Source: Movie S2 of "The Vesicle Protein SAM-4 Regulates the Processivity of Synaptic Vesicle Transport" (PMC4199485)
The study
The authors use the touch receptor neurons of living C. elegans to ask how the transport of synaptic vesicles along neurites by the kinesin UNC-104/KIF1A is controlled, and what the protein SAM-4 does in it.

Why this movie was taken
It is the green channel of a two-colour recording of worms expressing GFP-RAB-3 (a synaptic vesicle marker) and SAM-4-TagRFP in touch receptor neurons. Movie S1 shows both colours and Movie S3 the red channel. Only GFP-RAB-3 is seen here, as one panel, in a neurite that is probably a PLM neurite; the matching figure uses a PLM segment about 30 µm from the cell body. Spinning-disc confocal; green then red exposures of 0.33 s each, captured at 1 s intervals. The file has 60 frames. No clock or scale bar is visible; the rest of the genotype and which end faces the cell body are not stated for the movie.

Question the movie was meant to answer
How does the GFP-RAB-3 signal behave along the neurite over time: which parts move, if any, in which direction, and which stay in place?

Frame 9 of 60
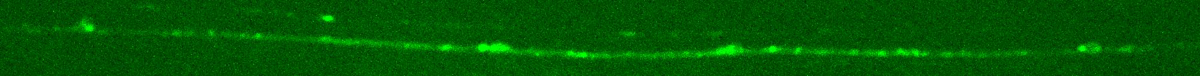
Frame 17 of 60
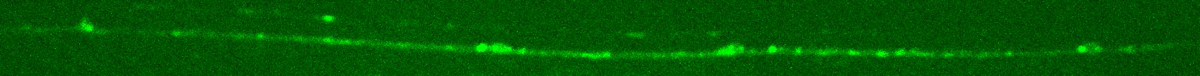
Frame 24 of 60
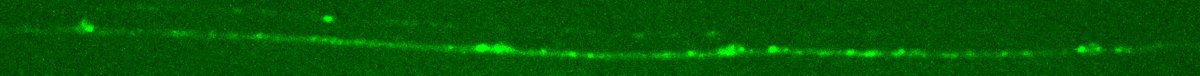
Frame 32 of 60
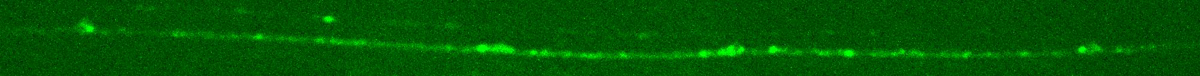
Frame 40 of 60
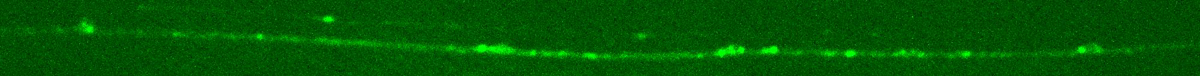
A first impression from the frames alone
Two small carriers, about 20 s apart, seem to halt at the same two places with a quick shift between them. Seen: a small RAB-3 patch rests near one position in frames 9-12, then lies a short step leftward in frames 14-17. A second patch rests at nearly the same first position in frames 24-32 and appears near the same second position at frame 33, then moves on. Inference: local features of the axon, such as microtubule ends, obstacles or tethering sites, may set where carriers stop, rather than motors stopping at random. Known: in worm motor neurons most pauses of this cargo fall at microtubule tips. The pattern rests on two dim carriers whose identities are not certain.

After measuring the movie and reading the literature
Two vesicle packets stop near one spot
In one worm touch neuron, one vesicle packet rested at two places about a micrometre apart, and some 20 seconds later a blend of spots moved from near the first place to the second and left part of its signal there, but two events in one axon cannot show that the axon has fixed stopping points.

The first reader proposed that two vesicle carriers, about 20 s apart, halted at the same two places, hinting at fixed stop sites. The test this needs, clustering of pause positions, came out unconvincing: P = 0.017, 0.12 and 0.55 at three thresholds, 0.12 in this stretch alone and 0.056 in the red channel. It would miss weak sites. Microtubule ends are not labelled, so the cause is untested.

What is seen? The first carrier behaves as described. It rests at x 1024-1021 in frames 8-12, steps about 15 pixels (roughly 1 µm), rests at 1010-1008 in frames 14-17, creeps to 1004, and runs left from frame 25. Drift is about one pixel.

The second event is real but more complicated. The spot near the first place wanders right and back in frames 21-28, and a dimmer spot lies there in frames 29-31. It brightens at frame 32 and a bright spot appears at 1009 in frame 33. By frame 35 that spot has become two: one moves on to 988, and one stays at 1009 and then 1004-1002 until about frame 43. Signal at the second place is 155 before and about 350 after. So 2 of 2 arrivals left signal there, while only 1 of 2 shows both rests cleanly. My first reading missed this remaining part.

A moving carrier from the outer accumulation probably joined the second event. An optimised leftward path beats shuffled frames (P=0.002). But without frames 32-33, two of 41 time shifts score at least as high, permuting its own frames gives P=0.09, and a slow neighbouring patch could explain its first points. Identity at 1 s intervals stays an inference.

A local stop site near 1003-1010 is possible: a faint peak lies there at other times too. But a static patch that overlaps with arrivals, or coincidence on a crowded axon, would look similar. The other two movies are the same recording and offer no repeat. Nothing here extends beyond two events in one axon.

The source paper plots pause frequency and kymographs (Fig 5); the passages read do not analyse positions, and its model figure has no stop sites. The general idea is already published: this cargo pauses at shared positions in worm motor neurons, taken as microtubule ends (PMC7873188), and a review describes stalling in crowded, actin-rich regions (PMC6823667). What is left is a two-event example, so the score stays low.

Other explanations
1. Fixed local stop site near 1003-1010 (microtubule end, actin-rich or crowded place), about 40%. For: 2 of 2 arrivals leave signal there, with similar creep; faint GFP peak there in frames 2-7 and 53-60, when neither patch is there. Against: clustering test not robust; a static patch already there could simply overlap with arrivals; n = 2.
2. Fixed site at the first place, 1024, about 20%. For: rests in frames 8-12 and 29-32, with a spot nearby in 21-28. Against: no persistent peak, empty in frames 36-44; the second spot wanders over 7 px.
3. Chance coincidence on a crowded axon, about 45% (may overlap with 2). For: about 4 recurring pause pairs are expected by chance in this stretch and 7 were found (P=0.12).
4. First reader's version, one second carrier resting in frames 24-32, hopping at 33, then moving on, about 15%. Against: movement in 21-28, brightening at 32, split at 34-35. For: a spot within 1019-1028 in every frame 21-32.
5. Drift, repeated frames or display, under 3%.

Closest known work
Nearest opened: PMC7873188 (Gramlich et al. 2021; passages). GFP::RAB-3 carriers in C. elegans motor neurons pause or traverse at the same positions, taken as microtubule ends; each site needed at least 5 pauses and 10 traverses, and about 73% pass. Same: cargo, animal, shared stop positions. Different: motor neurons, many carriers. It cites Yogev et al. 2016 for pauses at microtubule tips (not found in the open search).
PMC6823667 (review; passages) cites Sood et al. 2018 for stalling at actin-rich and stationary-cargo regions. Sood et al. (PMC13083050) could not be opened.
PMC4199485 (source; passages): pause frequency only.
Left as new: only a two-event example in one probable touch neuron.

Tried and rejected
My own first reading, that there was no dwell at the second place, was wrong: signal remains at 1009-1002 after frame 33. The hand-chosen path test (163 vs at most 142) was biased by choosing the path by eye; the optimised test gives mixed support. Pause clustering at three thresholds, in the far stretch and in red: not robust and not corrected for several tests. Power simulation: finds strong, well-spaced sites (0.8-1.0), misses weak ones. Drift and repeated frames: rejected. S1 and S3 as independent repeats: rejected.

